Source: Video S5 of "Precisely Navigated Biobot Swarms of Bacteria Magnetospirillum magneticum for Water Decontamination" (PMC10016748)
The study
The authors work with Magnetospirillum magneticum strain AMB-1, a spiral, flagellated bacterium that makes chains of magnetite crystals (magnetosomes) inside the cell. They test how the cells behave under an applied magnetic field in several kinds of water, and whether they can be used to take up a pesticide.

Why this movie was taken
It is the tap-water part of a set of motion studies; the others use distilled water, growth medium and river water. Cultured cells were centrifuged, transferred to tap water and filmed on an inverted Nikon microscope (100×). No fluorescent marker is described. Two pairs of coils made a rotating magnetic field (3 Hz and 5 mT are given for these experiments), set by joystick. After a title card there are four panels; the joystick icon with a red arrow shows the commanded direction: right (top left), up (top right), left (bottom left), down (bottom right). Thin coloured lines appear to be software tracks of cells. Scale bar 10 µm. No clock is printed, and the frame interval is not stated.

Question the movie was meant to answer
How do the bacteria in tap water move when the field direction is set to right, left, up or down?

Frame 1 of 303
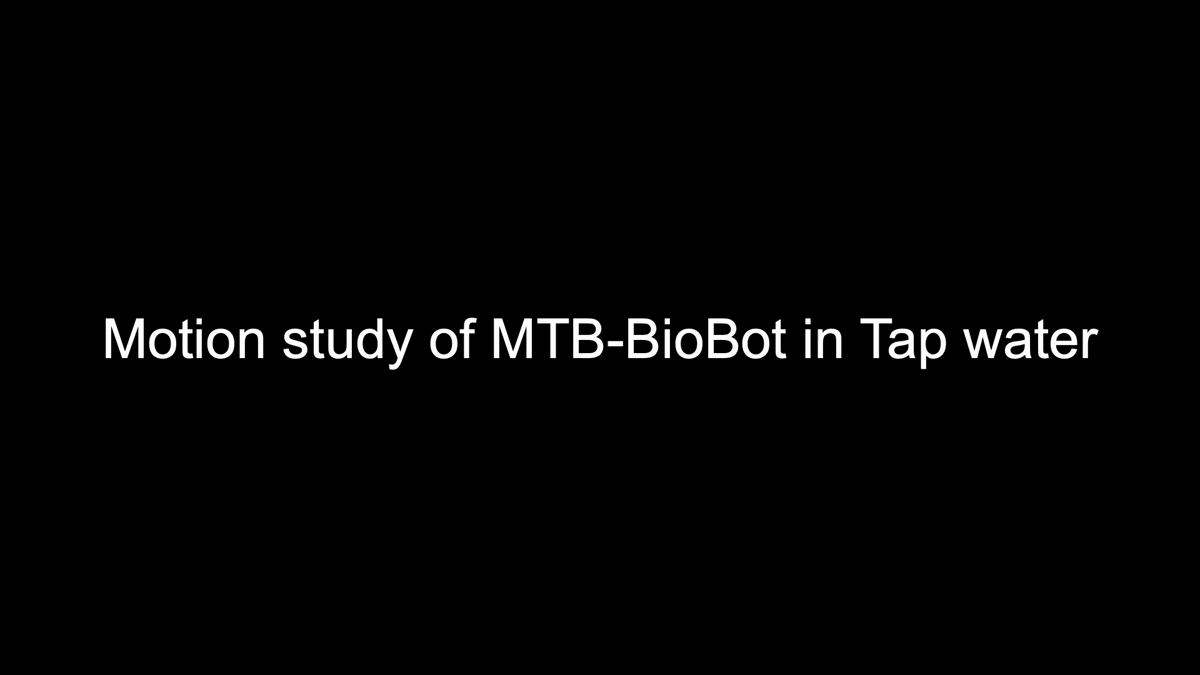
Magnetospirillum magneticum AMB-1 couples a built-in compass to a flagellar motor. From other work, each magnetosome is a membrane-bound magnetite crystal, and the actin-like protein MamK, with MamJ as a linker, holds the crystals in a chain along the helical cell. The chain's dipole lets a field turn the whole cell, but a uniform field exerts torque without pulling it along. Thrust normally comes from a flagellum at each pole, turned by ion-driven motors, and the cell can reverse its swimming direction. In nature, alignment to the geomagnetic field probably simplifies the aerotactic search for low-oxygen water.

The experiment asks whether this coupling survives in tap water, which is poor in nutrients and probably more oxygenated than this microaerophile prefers, and whether the cells follow four commanded directions. Because the field rotates at 3 Hz, movement could come from flagellar swimming steered by the chain, or from the field turning the cell so that it rolls along a surface or corkscrews. Cells drifting the same way whatever the command would instead suggest flow.

The opening frame is only a title card naming tap water; no cells are visible, so their motility, alignment and health are still unknown.

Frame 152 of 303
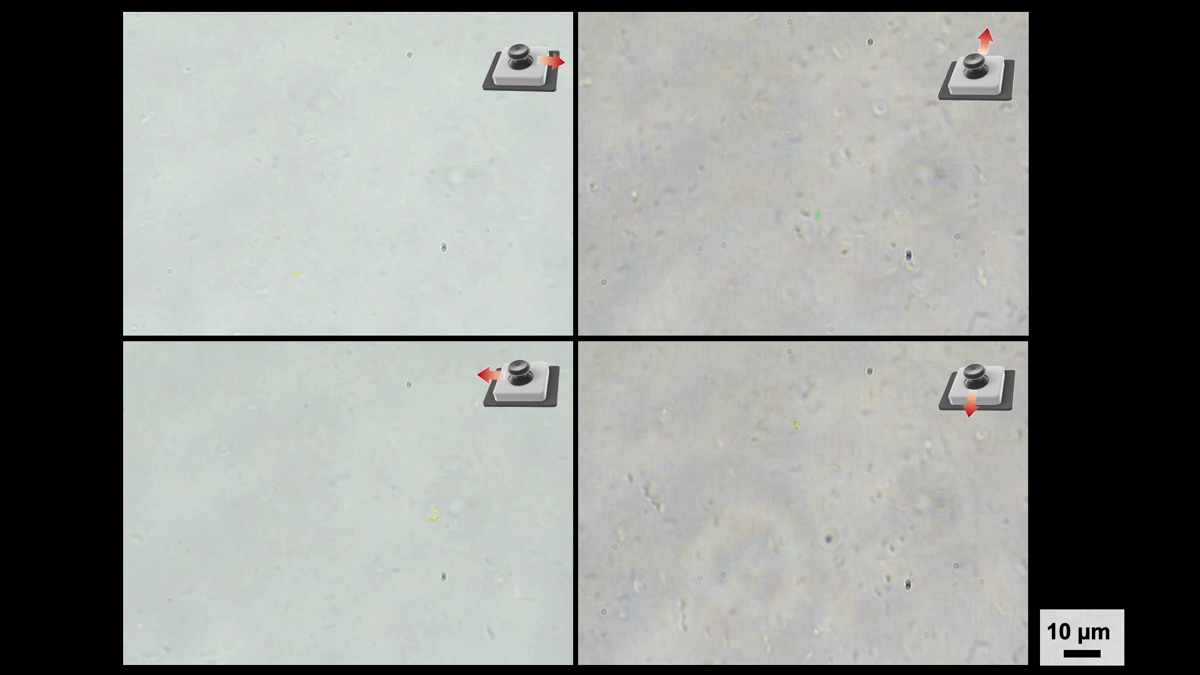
The AMB-1 cells are now in view under all four commands, but directed travel cannot yet be established. Small, often elongated bodies a few micrometres long, the size expected of AMB-1, lie scattered through the tap water. They are denser in the up and down fields, where some sit in short clusters, perhaps a remnant of centrifugation or cells sticking together. Their long axes show no obvious shared direction.

One cell per field carries a mark about a cell length across, looped in the down field. This is probably the outline the tracking software draws around the cell it follows; no path trails behind it yet, so the mark says nothing about movement. At 5 mT, roughly 100 times Earth's field, magnetic torque on an intact chain should far exceed thermal agitation, so cells could turn without their flagella working. Swimming, rolling and drift therefore remain unresolved. The identical dark spots recurring in every field are probably dirt in the optics, not stalled cells.

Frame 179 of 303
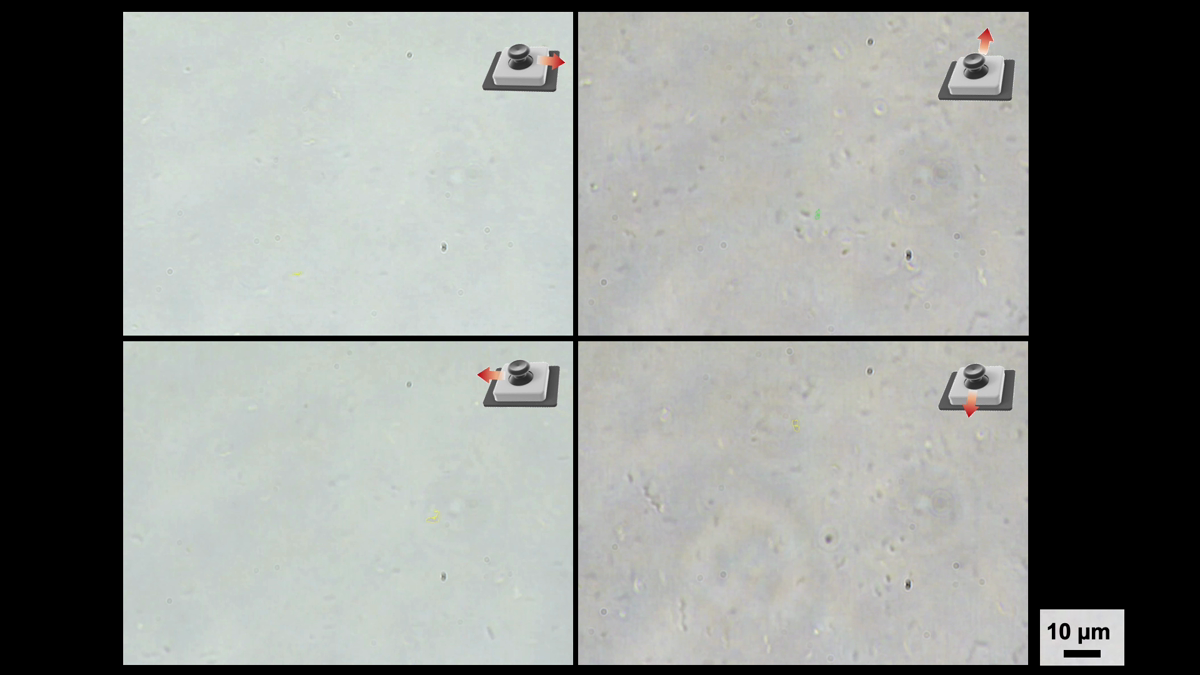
No AMB-1 cell visibly travels, turns or changes shape over this interval under any of the four commands, and the marks on the followed cells neither move nor gain a trail. This is not good evidence that tap water has stopped the flagellar motors or disabled the magnetosome chains. Even dead, unattached cells of this size should jitter and slowly reorient through Brownian motion, and those with an intact chain would be expected to turn with a field rotating in the image plane.

Cells stuck to the glass could resist both, but adhesion is unlikely to hold every body, including the out-of-focus ones, so exactly in place in all four fields. More probably the recording is paused here on a held image. Swimming, rolling and drift therefore remain untested.

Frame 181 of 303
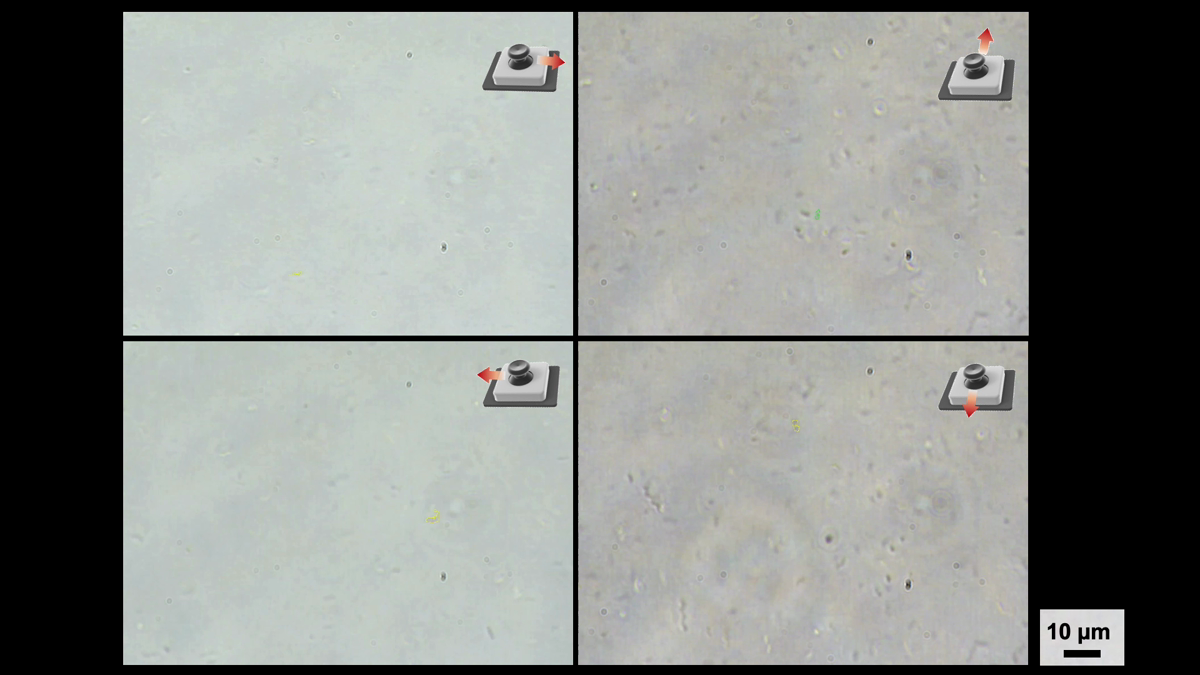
The AMB-1 cells show no resolvable response over these two frames. In all four fields the bodies keep their positions and orientations, including the small cluster beside the marked cell in the up field. The marks do not advance, and their slightly crisper outlines come with a sharpening of the whole image, so they are not a sign of movement.

The interval is too short to say much about motility. If playback were about 30 frames per second in real time, a 3 Hz field turning in the image plane would sweep roughly a fifth of a revolution here, and a free cell following it should visibly reorient. None does, which fits the held image suspected earlier, though cells stuck to the glass or a cell spinning about its own long axis could also look unchanged. Whether the chains and flagella work in tap water remains open.

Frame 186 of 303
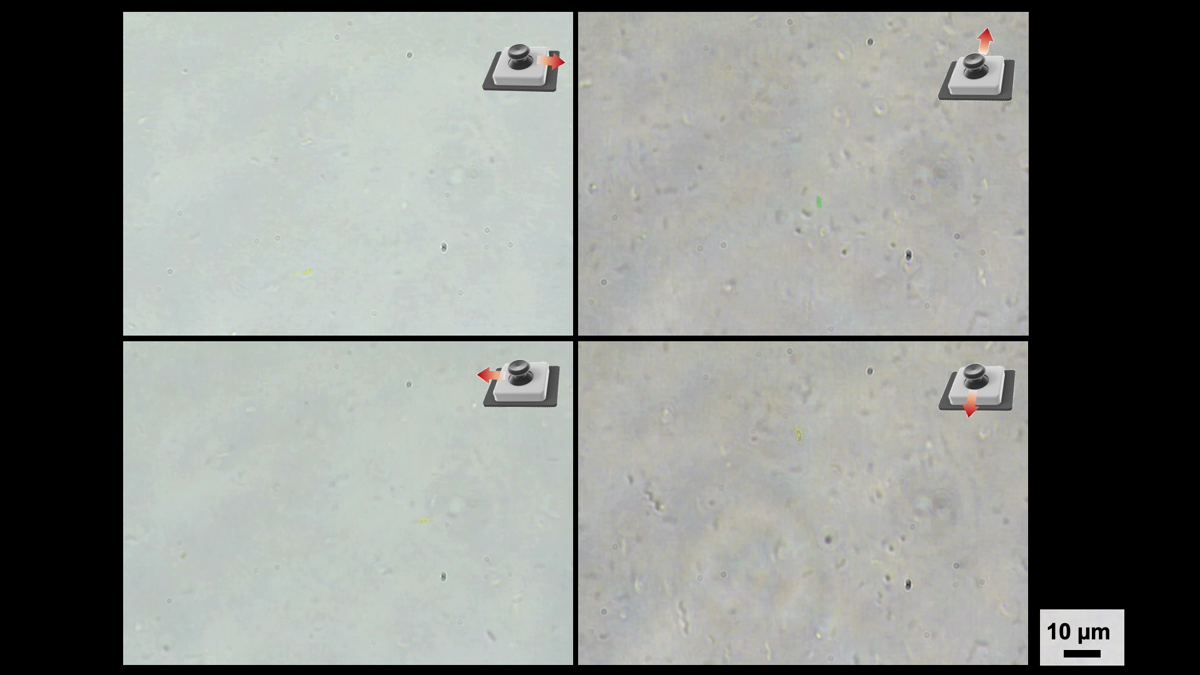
The AMB-1 cells now swim, and in the up field several also swing round onto the commanded axis. At least three unmarked cells there that start lying across or oblique to the command begin turning, and two lie along it within about four frames. If playback is real time at about 30 frames per second, that is some 0.15 s, far too fast for Brownian turning. The likely cause is field torque on intact magnetosome chains, as if the field had just been switched upward. In the other three fields many cells already lie along the command.

Each followed cell advances roughly 1.5–3 µm, about a cell length or less, toward its command, and unmarked cells in the left, up and down fields travel the same way. Flow of the whole sample is an unlikely cause, because the upward cell pulls away from its cluster and other bodies stay put. Cells travel along their long axes, which fits a chain holding the heading while flagella, or field-driven corkscrewing of the helical body, supply thrust; rolling sideways would put the long axis across the path. The implied speed is roughly 10–20 µm/s, plausible for flagellar swimming.

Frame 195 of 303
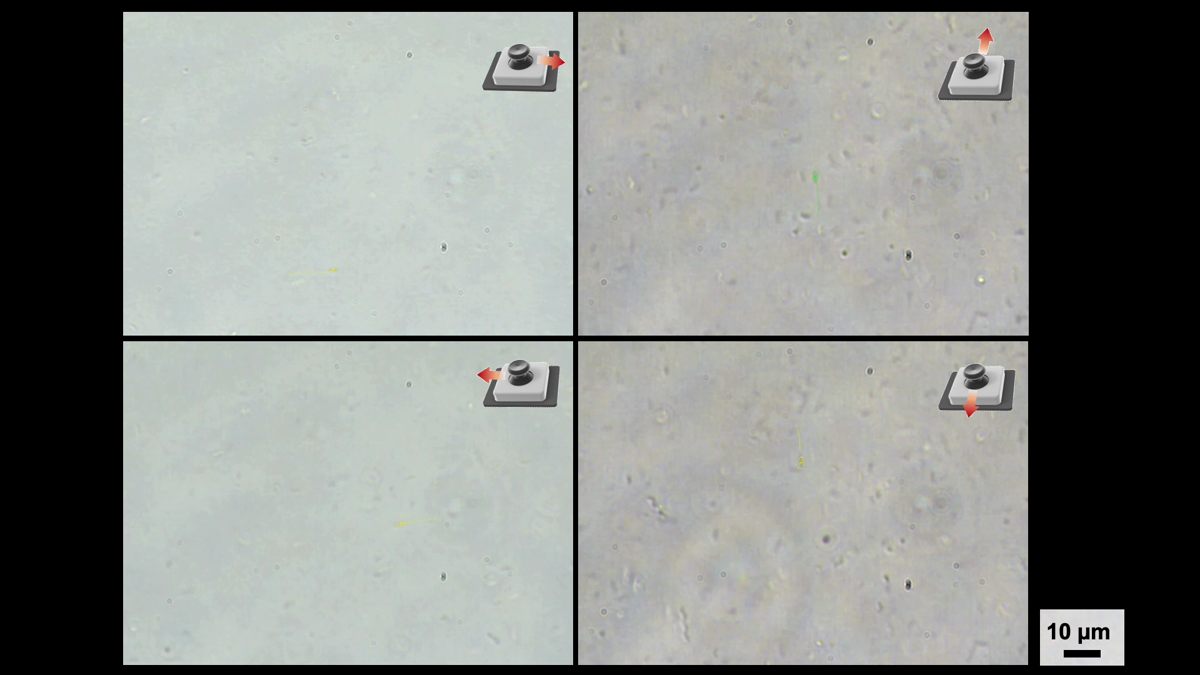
The four followed AMB-1 cells keep swimming along their commanded headings without a visible reversal, and they are not alone. Each advances roughly 6–7 µm, two to three cell lengths, leaving a nearly straight trail. Unmarked cells travel the same way in every field, a dozen or more each in the up, left and down fields, so the response is shared by much of the motile population. In the up field the last crosswise cells finish turning, and most elongated cells there now lie near the command, as expected if chain torque sets the body axis.

If playback is real time at about 30 frames per second, the followed cells move at some 20–25 µm/s. A micrometre-scale helix turned at 3 Hz would corkscrew only a few micrometres per second, so flagella would be the likelier engine. End-over-end tumbling along the glass could be that fast, but no such swinging is resolved.

Two long, wavy bodies in the down field, probably elongated helical cells, creep the same way by only 1–2 µm. That pace would suit corkscrewing, though weak flagellar thrust on a long, high-drag body could match it. Other bodies hold their places, which argues against flow; they may be stuck or immotile.

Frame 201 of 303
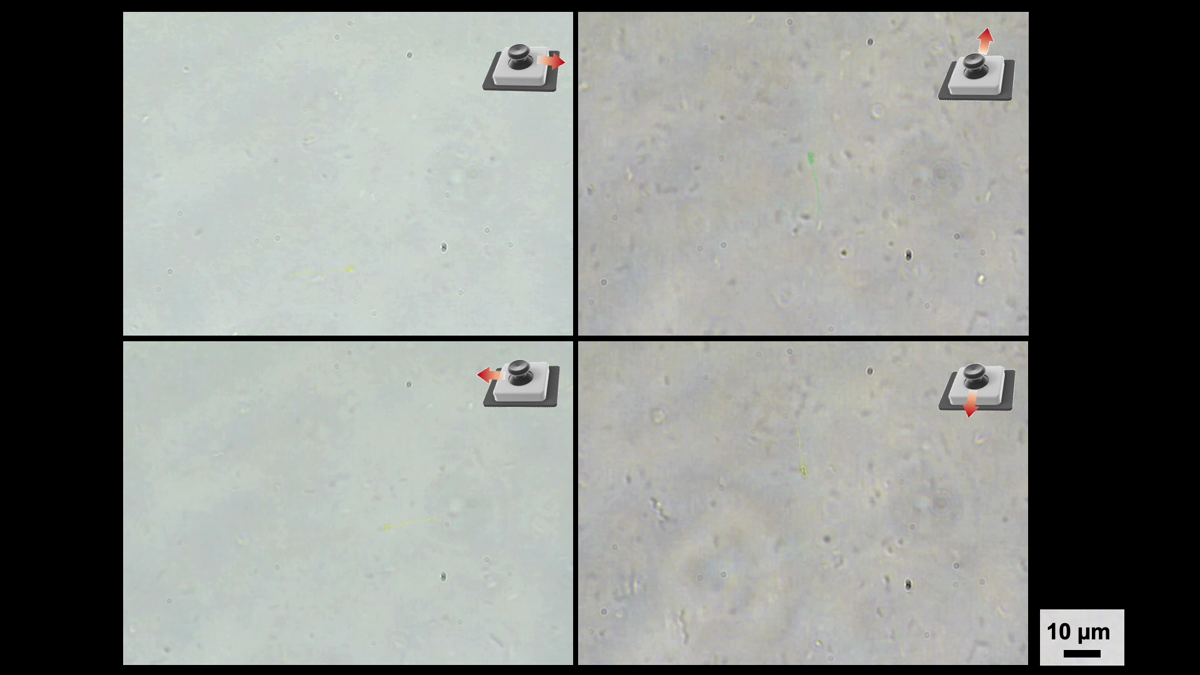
The followed AMB-1 cells keep swimming along their commanded headings without reversing. The rightward, leftward and upward cells advance about 4–5.5 µm, while the downward cell's mark advances only about 2 µm. Its outline had jumped ahead just before, so much of this lag may be tracking error rather than a slower motor; a brief tilt or contact with the glass could add to it. With flagellar thrust, each cell's speed would in any case depend on its own motors, shape and drag near the glass.

Steering holds: the upward path bows gently to one side and the downward cell veers somewhat, but both stay within about 20° of command. Unmarked cells again travel with the marked one in every field, and the long, wavy cells of the down field creep on at about a quarter of its usual pace.

In the up field, one unmarked cell swims down, against the command, with its long axis still along it. That is the behaviour expected when torque fixes the axis but flagella decide which end leads; other work describes Magnetospirillum travelling both ways along field lines [PMC11293504].

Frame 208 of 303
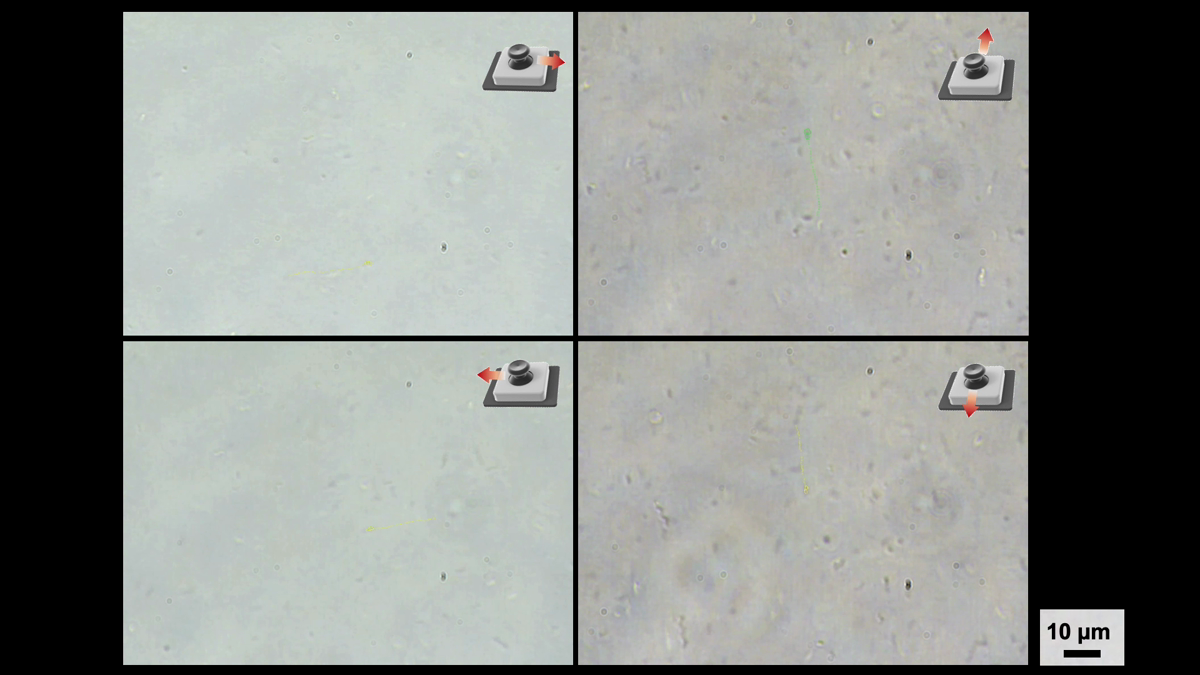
The followed AMB-1 cells keep swimming forward under all four commands, and the downward cell covers about 5 µm, in line with the 4.5–6.5 µm of the others. Its heading is within about 10° of the command. Its earlier lag was therefore brief or a tracking error, arguing against lasting motor failure or a damaged magnetosome chain.

The rightward cell now angles about 15–20° off command, while the others remain within roughly 10°. Small deviations that differ between cells fit a chain that limits heading errors without fixing the path exactly; helical wobble or drag from the glass probably adds the rest.

No followed cell reverses. From other work, only about 5% of AMB-1 cells reversed during tracking in growth medium [PMC11293504], so a steady run is not unusual. Many unmarked cells advance along the command too, and a few appear to go the opposite way; the rest stay near their places. Motile cells heading both ways past stationary ones cannot be explained by a single flow.

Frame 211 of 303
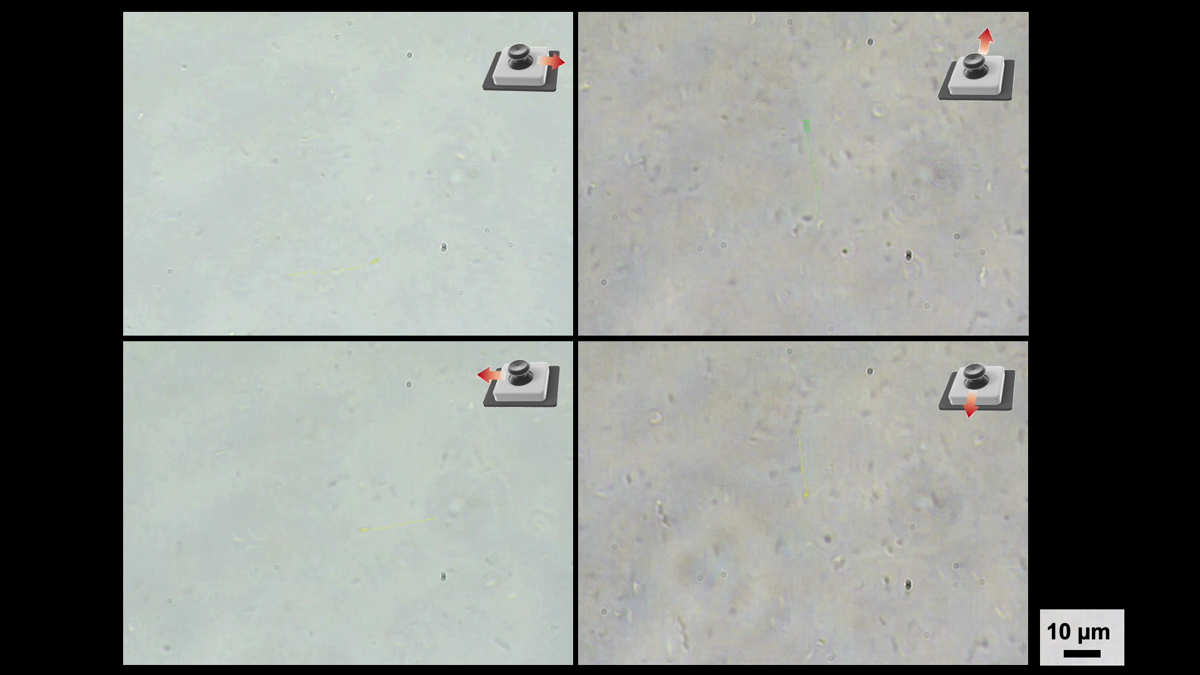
The followed AMB-1 cells keep swimming forward without a pause or reversal, each gaining about 1.5–2.5 µm, less than a cell length, over three frames. At this size water drag stops a cell almost at once when thrust ends, so continued advance means propulsion is being renewed throughout, most likely by flagellar motors still running on the cell's ion gradient in tap water. The pace is similar to before, with the leftward and downward cells slightly slower, a difference near the measurement limit.

Steering also holds. The downward cell now heads almost exactly along its command, supporting the view that its earlier veer was transient, while the rightward cell stays about 15° and the upward cell about 10° off. The rightward cell's mark tilts away from its path in the last frame; this may be body wobble as the helical cell counter-rotates against its flagella, but one frame of a software-drawn mark cannot establish it. Unmarked cells in every field continue along their commands as well.

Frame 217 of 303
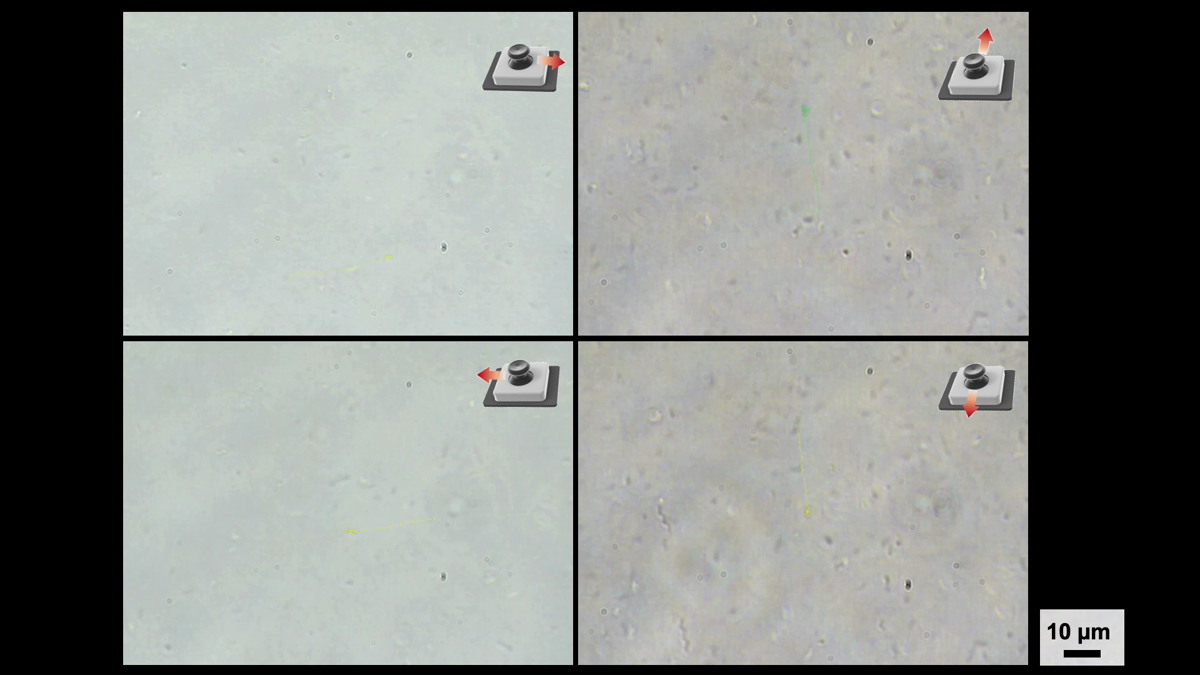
The followed AMB-1 cells keep swimming without a reversal, each adding about 3.5–4.5 µm. Their runs now span roughly 22–28 µm, seven to nine cell lengths, so propulsion in tap water outlasts a brief burst.

The upward cell now heads almost exactly along its command and the downward cell stays close to its own, while the rightward cell remains 15–20° off. The rightward mark again lies along its path, so its earlier tilt was transient, from wobble or tracking.

A swimming cell this size can hold fairly straight for about a second without help, so straightness alone is weak evidence for the chain. The shared heading of marked and unmarked cells, different in each field and matching its command, is much stronger, as is the turning onto the axis seen at the start of the upward run. In the down field the two long, wavy cells have now crept several micrometres toward the command. Their slow pace could reflect field-driven corkscrewing, or weak flagella working against the drag of a long body.

